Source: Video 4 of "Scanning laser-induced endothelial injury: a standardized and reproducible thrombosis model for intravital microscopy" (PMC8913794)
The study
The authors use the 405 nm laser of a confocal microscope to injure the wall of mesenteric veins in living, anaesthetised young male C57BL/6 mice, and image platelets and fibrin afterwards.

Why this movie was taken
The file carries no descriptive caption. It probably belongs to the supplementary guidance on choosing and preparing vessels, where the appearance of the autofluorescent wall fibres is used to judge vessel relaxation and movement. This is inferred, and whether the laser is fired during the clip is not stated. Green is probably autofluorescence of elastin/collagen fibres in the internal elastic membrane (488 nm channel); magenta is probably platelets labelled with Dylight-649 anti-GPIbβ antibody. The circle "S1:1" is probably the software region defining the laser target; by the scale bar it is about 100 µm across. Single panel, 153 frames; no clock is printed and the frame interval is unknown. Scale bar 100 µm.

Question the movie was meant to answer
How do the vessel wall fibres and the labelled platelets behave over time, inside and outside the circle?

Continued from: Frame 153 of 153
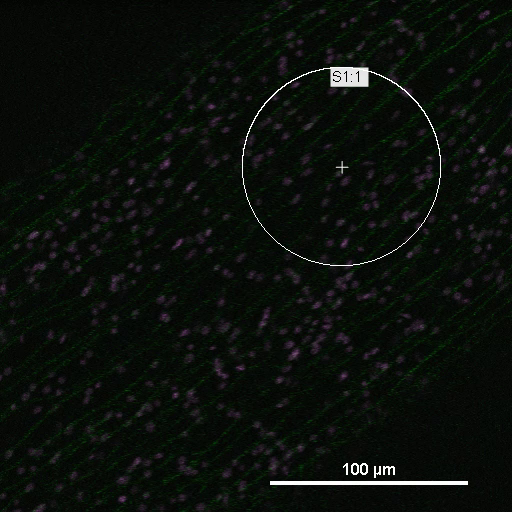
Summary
A relaxed mesenteric vein carries blood past an endothelium that normally keeps platelets quiescent and hides collagen and von Willebrand factor; elastic fibres beneath let the wall stretch and recoil. The vein kept this non-thrombotic state from frame 1 to 153 (frame interval unknown). GPIbβ-labelled platelets flowed along its axis from the target's end toward the far end, typically 50–60 µm per frame. They stayed about one and a half times denser along both flanks than along the axis throughout. A few single platelets, all outside the target, held still before leaving: near one margin (frames 2 to at least 8), just outside the target (about 45–54) and near the other margin (142–149). None seeded a deposit. The probable elastin and collagen fibres kept their paths to within about 0.3 µm, without drift. They faded and returned about every 18 frames (near 12, 31, 50, 66, 84, 103, 118, 137 and 153), probably as the wall moved in depth. No contraction, fibre break or thrombus developed.

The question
The movie answers the question largely. Wall fibres stayed continuous and nearly fixed sideways inside and outside the circle, with brief, rhythmic fading (frames 12–14, 31–33, 49–51, 65–68). Platelets streamed through both places. Their density inside the circle was about 95% of that in matching parts of the vein outside and did not rise. In another movie of this study, signal builds up and stays around a circled target; nothing like that happens here. The vein therefore looks relaxed and uninjured. The clip cannot show whether the laser fired, how fast platelets moved in real time, or tethering shorter than a few frames. Subtle damage to the unlabelled endothelium also remains possible.

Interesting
Single platelets held still for about seven to ten frames while hundreds of micrometres of blood passed, yet recruited none. My confidence is high that they were held, low on how. Von Willebrand factor–GPIb bonds or endothelial P-selectin could do it. Blocking each, with an endothelial label and faster imaging, would test this.

Platelets formed two crowded lanes, with fewer, somewhat faster platelets and fainter fibres along the axis. A flat section through a domed wall would cut the layer that red cells push toward the wall (PMC8539585). My confidence is high in the lanes, moderate in the cause. Z-stacks with labelled red cells would separate flow from sectioning.

The wall has two rhythms: fading about every 18 frames, and a sideways shift of about 0.13 µm every 3.1 frames. Breathing and heartbeat are natural candidates. My confidence is high that both rhythms exist, low on their source, since sampling could alias faster ones. Recording respiration and an electrocardiogram with the frames would settle it and show when to fire the laser.

Platelets also formed an arc around an unlabelled space (frame 8) and a cluster with a dim centre (frame 32), possibly carried on leukocytes. My confidence is low. Anti-CD45 labelling would test it.

